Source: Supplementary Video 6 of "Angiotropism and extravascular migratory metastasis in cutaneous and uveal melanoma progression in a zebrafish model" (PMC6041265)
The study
The authors study how human cutaneous and uveal melanoma cells behave in relation to blood vessels, using co-cultures with endothelial tubules and xenografts in living zebrafish embryos.

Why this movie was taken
It is a zoomed-in view of one cell from a larger time-lapse (Supplementary Video 5). Human cutaneous melanoma cells, line C8161-GFP (green), were injected into the yolk of 2-day-old Tg(kdrl:Hsa.HRAS-mCherry) embryos, whose endothelial cells express mCherry (red, blood vessels). The anaesthetised embryo was embedded in agarose and imaged live on a confocal microscope (25x oil objective), starting from 30 hours after injection. The paper identifies the vessel beside the cell as the caudal vein. Other bright red or green objects in the crop are not identified. Single panel; one acquisition every 25 min, for about 10 h in total. No clock or scale bar is visible in the first and last frames.

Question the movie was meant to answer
How do the shape and position of a melanoma cell near a vessel in a living embryo change, if at all, over several hours?

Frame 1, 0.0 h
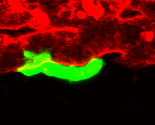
A human melanoma cell lies stretched along the outer face of the caudal vein in a zebrafish embryo a little over three days old, 30 h after injection into the yolk. Its cytosolic GFP fills the body, while membrane-targeted HRAS-mCherry outlines the fish endothelium. This vein normally drains the tail through a thin, remodelling endothelium, which a tumour cell could grip through adhesion receptors and crawl along using actin-driven protrusion and contraction, or cross through junctions. In mouse brain, cells of this line lie along and spread over the abluminal vessel surface without entering it (angiotropism, PMC4822155). The movie tests whether this cell stays, crawls or crosses.

The cell is already elongated and moulded to the wall, its long face following the endothelial curve, which suggests adhesion rather than chance contact. The mCherry haze of the vein lies on one side of the bright endothelial line and the cell body on the other, where endothelial signal is absent, so the body is outside the vessel. It is also polarised: one end is blunt and smooth with only a tiny projection, while the other spreads into ragged, lamellipodium-like protrusions that overlap the vein. A 3D reconstruction of this time-lapse shows them draped over the vein's outer flank, although it could hide a fine process inside the wall. Beyond the blunt end, the endothelium arches over an unlabelled pocket that the cell does not occupy. Direction of travel, if any, is still unknown.

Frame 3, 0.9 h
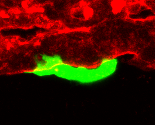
The melanoma cell holds its place on the caudal vein wall while remodelling its edges. Its blunt end keeps almost the same distance from the endothelial arch, and cell, arch and neighbouring vessels all shift together, so this displacement is embryo growth or drift rather than crawling. The cell's body staying matched to the wall's curve through that shift supports the earlier idea of firm adhesion.

The activity is at the ragged end. The broad protrusion thins and opens into an arc around a GFP-free gap, as expected if actin-rich lamellipodia are locally collapsing and re-forming. Below it, a thin process becomes more distinct and reaches slightly farther along the endothelium. This could be a new probing extension or a retraction fibre left as the adjacent edge narrows. Meanwhile the blunt end loses its tiny projection and stays smooth. The cell is therefore testing its surroundings without yet committing to a direction, and nothing here shows it crossing the wall.

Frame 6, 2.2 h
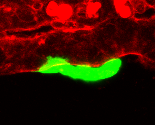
The melanoma cell is withdrawing its ragged end while its blunt end stays put. Cell, endothelial arch and neighbouring vessel landmarks again shift together, and the blunt tip keeps its distance from the arch, so there is still no net crawling.

The thin GFP arc fades first, then the ragged protrusion gathers into a compact, smoother-edged mound, so the area of cell overlapping the vein falls by about 40%. The slender process along the endothelium breaks into faint pieces by 1.7 h, but a thin, dim thread remains at 2.2 h. This stepwise loss, spread over more than an hour, fits lamellipodial actin disassembly with myosin pulling the edge inward, though part of the sheet could instead have left the focal plane. The process could be a retraction fibre or a probe that has stalled; its fading does not tell them apart.

At the blunt end, the cell's wall-facing edge smooths into a closer fit with the sloping endothelium, probably tightening adhesion there. Retraction at one end with anchorage at the other could prepare polarised movement, but no leading edge has advanced. The mound reaches less far over the vein than before, so crossing gains no support.

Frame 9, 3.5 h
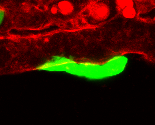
The melanoma cell pushes its tapered tip slightly back out along the vein wall while the withdrawal of its broad protrusion pauses. The tip advances, mostly by 3.0 h, and is still nearly as far out at 3.5 h; once tissue drift is removed this amounts to only a few per cent of the cell's length. The mound overlapping the vein covers about the same area as at 2.2 h but frays into fainter wisps, and a small tuft beside it rises and then fades. GFP-filled cytoplasm is probably flattening into the tip as actin-driven protrusions find new adhesion, though a change of focal plane could exaggerate the thinning.

The blunt end also advances by a couple of per cent, even after allowing for drift, and tiny projections there at 3.0 h are gone by 3.5 h. The cell is therefore lengthening very slightly both ways rather than translocating. This weakens my earlier suggestion that retraction was preparing polarised movement; small, local extensions around a fixed body fit better.

The endothelial line stays continuous across the cell, and no body material shifts past it, so crossing remains unsupported. A second GFP-positive object, possibly other melanoma cells in the venous plexus, comes into view because the tissue drifts, carrying it along.

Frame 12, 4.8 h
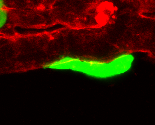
The melanoma cell has drawn back its exploratory edge while keeping its grip on the caudal vein wall. Its blunt end moves with the nearby endothelial landmarks, so tissue drift explains the apparent movement and the cell has not crawled.

The wisps overlapping the vein persist at 3.9 h, thin by 4.3 h and are nearly gone by 4.8 h, leaving a low, smooth mound whose overlap with the vein is only about a fifth of that at the start. The tapered tip also recedes slightly, by a few per cent of the cell's length beyond drift, and its outermost part is now a faint strand. Lost protrusive actin assembly, with myosin pulling the edge in, would explain this, though a focal change could hide thin sheets. Taken with the earlier notes, the broad protrusion has been shrinking for almost five hours with one pause, while the tip has made small advances and retreats. The bent body still fits the wall, so long-lived adhesions probably hold it while the margins turn over.

With less GFP past the endothelial line, crossing loses further support. In the plexus dorsal to the vein, unidentified mCherry-bright bodies rearrange and gather at the end of an endothelium-lined slit; they could be motile cells carrying fluorescent debris, but the melanoma cell shows no clear response.

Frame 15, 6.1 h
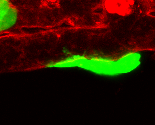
The melanoma cell has resumed probing after its long withdrawal, while its body stays anchored to the caudal vein wall. Its blunt end and the neighbouring vessel landmarks shift together, so there is still no net crawling, although the faint tapered tip lengthens along the wall by about 5% of the cell's length once drift is allowed for.

The cell stays quiet until 5.2 h; by 5.7 h its mound sends a wispy plume past the endothelial line, roughly doubling its reach over the vein, and this sharpens by 6.1 h into thin, branching strands. Finer wisps then also rise along the cell's middle, previously a smooth contact zone. Such slender processes suggest filopodia-like, actin-driven protrusions, probably sampling the vein surface and its matrix, though thin sheets entering focus could contribute. The 3D reconstruction shows branches at about this time lying on the vein's outer surface, so the overlap is better read as wrapping than as penetration. The body has not crossed.

The unidentified mCherry-bright bodies have merged into one mass that leaves the end of the endothelium-lined slit dorsal to the vein. The slit is much darker than the hazy vein, so it is probably an intercapillary mesh, a gap in the remodelling plexus of a kind known to change shape (PMC10706262), rather than a vessel lumen; it narrows here.

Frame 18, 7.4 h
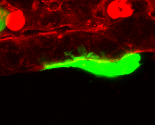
The melanoma cell is lengthening along the caudal vein wall while widening its zone of probing. Its tapered end first blunts slightly at 6.5 h, then advances by 7.0 h and again by 7.4 h, when the cell reaches its greatest length so far. Tissue drift is almost nil and the blunt end stays anchored, so the cell is spreading rather than moving as a whole. Its tapered portion becomes longer and more slender, probably because new adhesions let GFP-filled cytoplasm flow into the advancing process.

Past the endothelial line, the mound's strands persist, and by 7.0 h the middle wisps have grown into branching tufts and a faint, veil-like sheet, suggesting mixed filopodia-like and lamellipodial protrusion. Probing is thus no longer confined to one edge and has not yet been withdrawn. In the 3D reconstruction these branches spread over the outside of the vein, and the cell body remains outside. From 6.5 h a very faint process also appears on the cell's free side, facing away from the vein, so extension does not require wall contact.

Separately, a rounded mCherry-bright body now abuts the second GFP-positive object; their overlapping signals could mean contact, uptake or mere superposition in depth.

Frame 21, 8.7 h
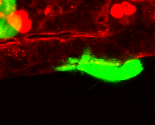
The melanoma cell is shifting its protrusive effort from along the caudal vein wall to over the vein's flank. Its tapered end retracts steadily, well beyond the small tissue drift in the same direction, while the blunt end holds station with the vessel landmarks, so the cell loses about a tenth of its length without crawling. By 8.3 h the body rounds off behind that end and joins the dimming process only through a narrow neck beside an mCherry seam. Myosin-driven contraction is probably returning cytoplasm to the body.

Meanwhile the tufts thicken and merge: wisps reach the concave contact near the blunt end by 7.8 h, and the central plume becomes dense by 8.7 h. Withdrawal at one site and protrusion at another can therefore run at once, so the margins are controlled locally rather than as a single edge. GFP now overlaps the vein more substantially, but the 3D reconstruction shows the plume as a tongue lying on the vein's outer surface. Wrapping around the vessel therefore explains the overlap better than penetration, though a fine process within the wall is not excluded. The body stays outside. The faint process on the cell's free side persists and lengthens.

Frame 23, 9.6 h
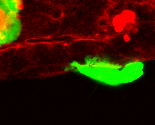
The melanoma cell finishes withdrawing its long process while remodelling its probes over the vein. By 9.1 h most of the process along the wall is lost, and a finger extends obliquely from the same end; by 9.6 h that finger has shortened into a stubby club beside faint remnants. Contractility probably returns cytoplasm to the body as actin assembly restarts at other sites.

The dense central plume splits into a rounded knob and wispy spikes, then becomes a lower, broader, branched fringe. This loss of reach argues against steady penetration, and the 3D reconstruction keeps these protrusions on the vein's outer surface. The mCherry seam stays largely traceable across the cell and the body remains outside. On the free side, the fine process has become a straight, hair-thin strand. After nearly ten hours, sustained attachment with shifting local probing fits best; neither crossing nor sustained crawling is shown.

The mCherry-bright body beside the second GFP-positive object changes shape at 9.1 h and is no longer distinct by 9.6 h; mCherry signal within that object could mean uptake, or simply movement in front of or behind it.

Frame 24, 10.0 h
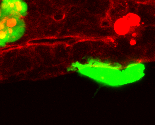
The melanoma cell ends the movie still anchored to the outside of the caudal vein wall, reshaping only its margins. Its body and blunt end shift by about as much as the vessel landmarks, so there is again no net crawling. At the opposite end, the stubby club frays into short, ragged projections, while the fringe overlapping the vein becomes more compact and a small tuft fills in near the concave contact. Actin-driven protrusions are probably turning over locally without gaining reach. The mCherry seam remains traceable and the body has not followed, so crossing is not shown.

The hair-thin GFP process on the cell's free side, traceable in some form since 6.5 h, is now brighter and clearly joined to the body. It could be a filopodium or a retraction fibre, and its persistence for over three hours shows that fine extensions are not confined to the wall.

The second GFP-positive object has a lobed, knobbly outline and contains discrete rounded mCherry-positive inclusions, which makes uptake more plausible than before, though overlap in depth remains possible; such an outline could also mean the cells are dying. The separate mCherry-bright mass keeps its two lobes, with small satellite bodies beside it, perhaps fragments.

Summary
A human melanoma cell stays attached to the outside of the caudal vein for ten hours while continually remodelling its margins. Its body keeps a bent shape fitted to the endothelium, probably through durable adhesions, while actin-driven protrusion and myosin contraction probably drive the edge changes.

At 0 h the cell has one blunt end and one ragged, spreading end. It gathers the ragged end into a mound by 2.2 h, pauses, and smooths by 4.8 h, when its overlap with the vein is about a fifth of the starting area. By 6.1 h fine strands pass the endothelial line again, and by 7.0–7.4 h the tapered process lengthens and probing spreads along the cell's middle. At 8.7 h the plume over the vein is densest while the process retracts. By 10.0 h that process is almost gone, the fringe is lower, and the body is shorter and thicker.

Most of the apparent travel, nearly half a cell length, is tissue drift shared with the aorta and intersegmental vessels in the wider view.

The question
The movie answers most of it. Shape changes clearly: the cell is elongated at 0 h, compacted at one end at 2.2 h, fringed and tapered at 6.1 h, longest at 7.4 h, plumed at 8.7 h, and about 15% shorter than at the start at 10.0 h.

Position hardly changes. Relative to the aorta, the blunt end creeps forward by only a few per cent of the cell's length by 8.3 h and ends where it began. The tapered end advances and then withdraws by about a fifth of the cell's length, so its net change is shortening, not crawling.

The body stays outside the vein, because only the opposite side of the endothelial line carries the vessel's mCherry haze. A 3D reconstruction of the same time-lapse shows the protrusions draped over the vein's outer surface. Wrapping explains the overlap best, as in abluminal spread of the same cell line in mouse brain (PMC4822155), although fine processes hidden within the wall cannot be excluded.

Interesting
First, the cell withdraws its process along the wall while its plume over the vein thickens (8.7 h). The two edges may compete for actin or membrane. The coincidence is clear but the cause is uncertain. Imaging an F-actin reporter in 3D, with Rac or myosin inhibition, would test this.

Second, the second GFP-positive object contains rounded mCherry-positive inclusions at 10.0 h; the wider view shows them from about 7.0 h, after mCherry-bright bodies had lain against it. It could be melanoma cells engulfing endothelial material, or a host phagocyte holding both labels, and its lobed outline at the end could mean dying cells. I have moderate confidence in the inclusions, low in uptake. Z-stacks, a macrophage reporter and a lysosomal dye would separate these.

Third, a fine process points away from the vein from 6.5 h and persists to 10.0 h, while the protrusions over the vein rise and fall around it. It may be a filopodium seeking new contact or a fibre tethered to unlabelled tissue. Confidence in its presence is good, in its role low. Labelling matrix and neighbouring host cells, or cutting the strand and watching for recoil, would test whether it carries tension.

